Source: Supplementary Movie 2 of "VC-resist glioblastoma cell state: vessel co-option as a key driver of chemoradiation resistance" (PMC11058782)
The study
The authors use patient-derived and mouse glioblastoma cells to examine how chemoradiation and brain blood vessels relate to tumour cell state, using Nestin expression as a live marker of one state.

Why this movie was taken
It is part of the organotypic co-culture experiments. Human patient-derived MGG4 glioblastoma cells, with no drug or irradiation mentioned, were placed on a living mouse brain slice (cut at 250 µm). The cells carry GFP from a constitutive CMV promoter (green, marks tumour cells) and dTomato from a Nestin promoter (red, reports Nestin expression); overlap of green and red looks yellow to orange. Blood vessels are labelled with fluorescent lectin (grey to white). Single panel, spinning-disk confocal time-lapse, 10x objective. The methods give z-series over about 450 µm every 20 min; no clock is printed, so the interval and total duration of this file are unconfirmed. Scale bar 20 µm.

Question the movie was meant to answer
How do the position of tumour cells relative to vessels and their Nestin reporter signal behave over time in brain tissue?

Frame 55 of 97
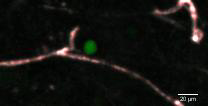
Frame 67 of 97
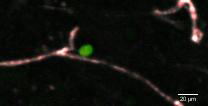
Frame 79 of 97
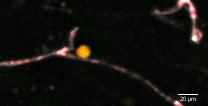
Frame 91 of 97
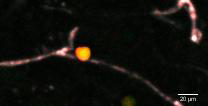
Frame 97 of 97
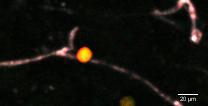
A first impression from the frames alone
A cell with no visible vessel contact also becomes reporter-positive, a few hours after the vessel-bound cell. Seen: this cell is faint and GFP-only at first, then gains dTomato relative to GFP through the end, while separated from the visible capillary in projection. Inference: either contact is not needed (slice-wide, diffusible, culture-time or stress cue), or earlier proximity to the capillary left a delayed response, or the two positive cells share a clock. An unseen vessel above, below or beyond the field edge is also possible. It is the closest thing to an internal control and weakens a contact-only reading.

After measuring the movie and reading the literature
Off-vessel tumour cell turns reporter-positive, cause unclear
One glioblastoma cell lying about 25 µm from the nearest visible capillary also shows the red Nestin signal late in the movie, but its green signal rises almost together with it, so it may be a cell coming into view, and the paper already shows that vessel contact is not needed.

What cannot be tested comes first: the file has no z-stack, no raw intensities and no tissue below the field edge, so neither absence of vessel contact nor true induction can be proved for this cell.

The movie is offered as a tumour cell that moves to a capillary and then switches on Nestin. Of the two other tumour cells in view, one, at the lower edge, also turns yellow without visibly touching the capillary.

That cell is real and so is its colour. It emerges as a faint green spot around frames 51-60, about 23-25 µm from the capillary, and ends at red 81, green 56. Empty patches give nothing comparable. Its red begins at frame 77 (76-78), against 64 (63-65) in the vessel-bound cell. By the hours on Fig. 5I the lag is under two hours; by the Methods interval, about four.

What it means is less secure. In the vessel-bound cell, red rises about forty-fold while green changes about 1.6-fold, as induction should look. In the off-vessel cell green rises about eight-fold, starts one to five frames before red, and the two lie on one line with a negative red intercept. A cell already positive, entering the imaged depth with its faint red clipped by display settings, could look the same. The vessel-bound cell itself shows a small negative red intercept early on, which speaks for some clipping. My test from the cell's rim was indecisive. Loss of green, the reader's own refuter, is excluded. A hidden vessel is not.

The third cell, upper right, shows no red in any time bin. At matched green it had red of -0.4 against 20.2, so green does not leak into red. Those frames precede any conversion, however, and later the cell is too dim to weigh much. In Supplementary Movie 1 the one converting cell reddens beside the vessel, by eye just before touching, while other attached cells stay dark.

The paper never mentions this cell, and Fig. 5I crops it out. Yet contact independence is its own conclusion: conditioned medium converts cells, including cells in agarose, and some convert with no vessels. Supplementary Fig. 12B plots off-vessel Nestin-high cells, nearly gone by 10 h, which speaks against this cell being common. Others report paracrine endothelial reprogramming.

I conclude: one confounded candidate, in one movie, for a known behaviour. It is a caution that visible contact is not the whole story, not a new finding.

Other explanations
1. An already NesHI cell comes into view and a red display black level hides faint red (about 28%). For: near-joint rise and R = 1.70G - 18.3; the vessel-bound cell also has a negative within-frame red intercept of -5 to -10 in frames 66-72; 29-35% of late pixels have red of 5 or less. Against: rim at G about 14 in frame 96 has R about 18, while the centre at the same G in frame 74 has R about 6. Not decisive: compression simulations overlap with and without an offset.
2. An unseen vessel touches it below the edge or out of plane (about 15%). For: centre under 4 px from the edge. Against: no bright lectin structure in the visible half (local blue max 17).
3. Earlier capillary proximity with delay (about 5%). For: invisible before about frame 50. Against: it first appears already about 23 px away.
4. Slice-wide switch of all cells (about 2%). Against: cell 2 shows no red in any time bin, though it is dim late.
Excluded: loss of green (green rises about 8-fold); noise; green bleed-through.

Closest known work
PMC11058782 (source, opened): same cells and reporter; conditioned medium alone turns cells on and controls convert at a low rate. What is left as new: one individual off-vessel candidate tracked in a slice.
PMC9485157 (opened): endothelial conditioned medium and vesicles reprogramme proneural glioma stem cells by a paracrine route. No Nestin reporter or vessel distance in slices in the passages read.
PMC6588602 (opened): endothelial cells support Nestin-marked stem-like behaviour partly by secreted IL-8; contact left open. Collagen gels, days.
PMC5894940 (opened): glioma stem cells contact vessels in brain slices; no live state reporter in the passages read.
PMC13728213 (abstract opening only; not opened): invasion-phenotype switching in brain slices.

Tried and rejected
Repeated or interpolated frames: none found by frame phase. Noise: rejected by empty-disc null. Red black level by rim-versus-centre: inconclusive; a check stopped with an index error at its last frame and the rest was rerun in a check. One-frame gap between green and red breaks: not robust, 1-5 frames depending on the fit. Earlier contact of cell 3: none found; the green maximum at y 77, x 130 in frames 31-60 lies beside the capillary and is probably a compression halo (inference). Cell 3 coordinates before about frame 50 in a check follow background and were not used.

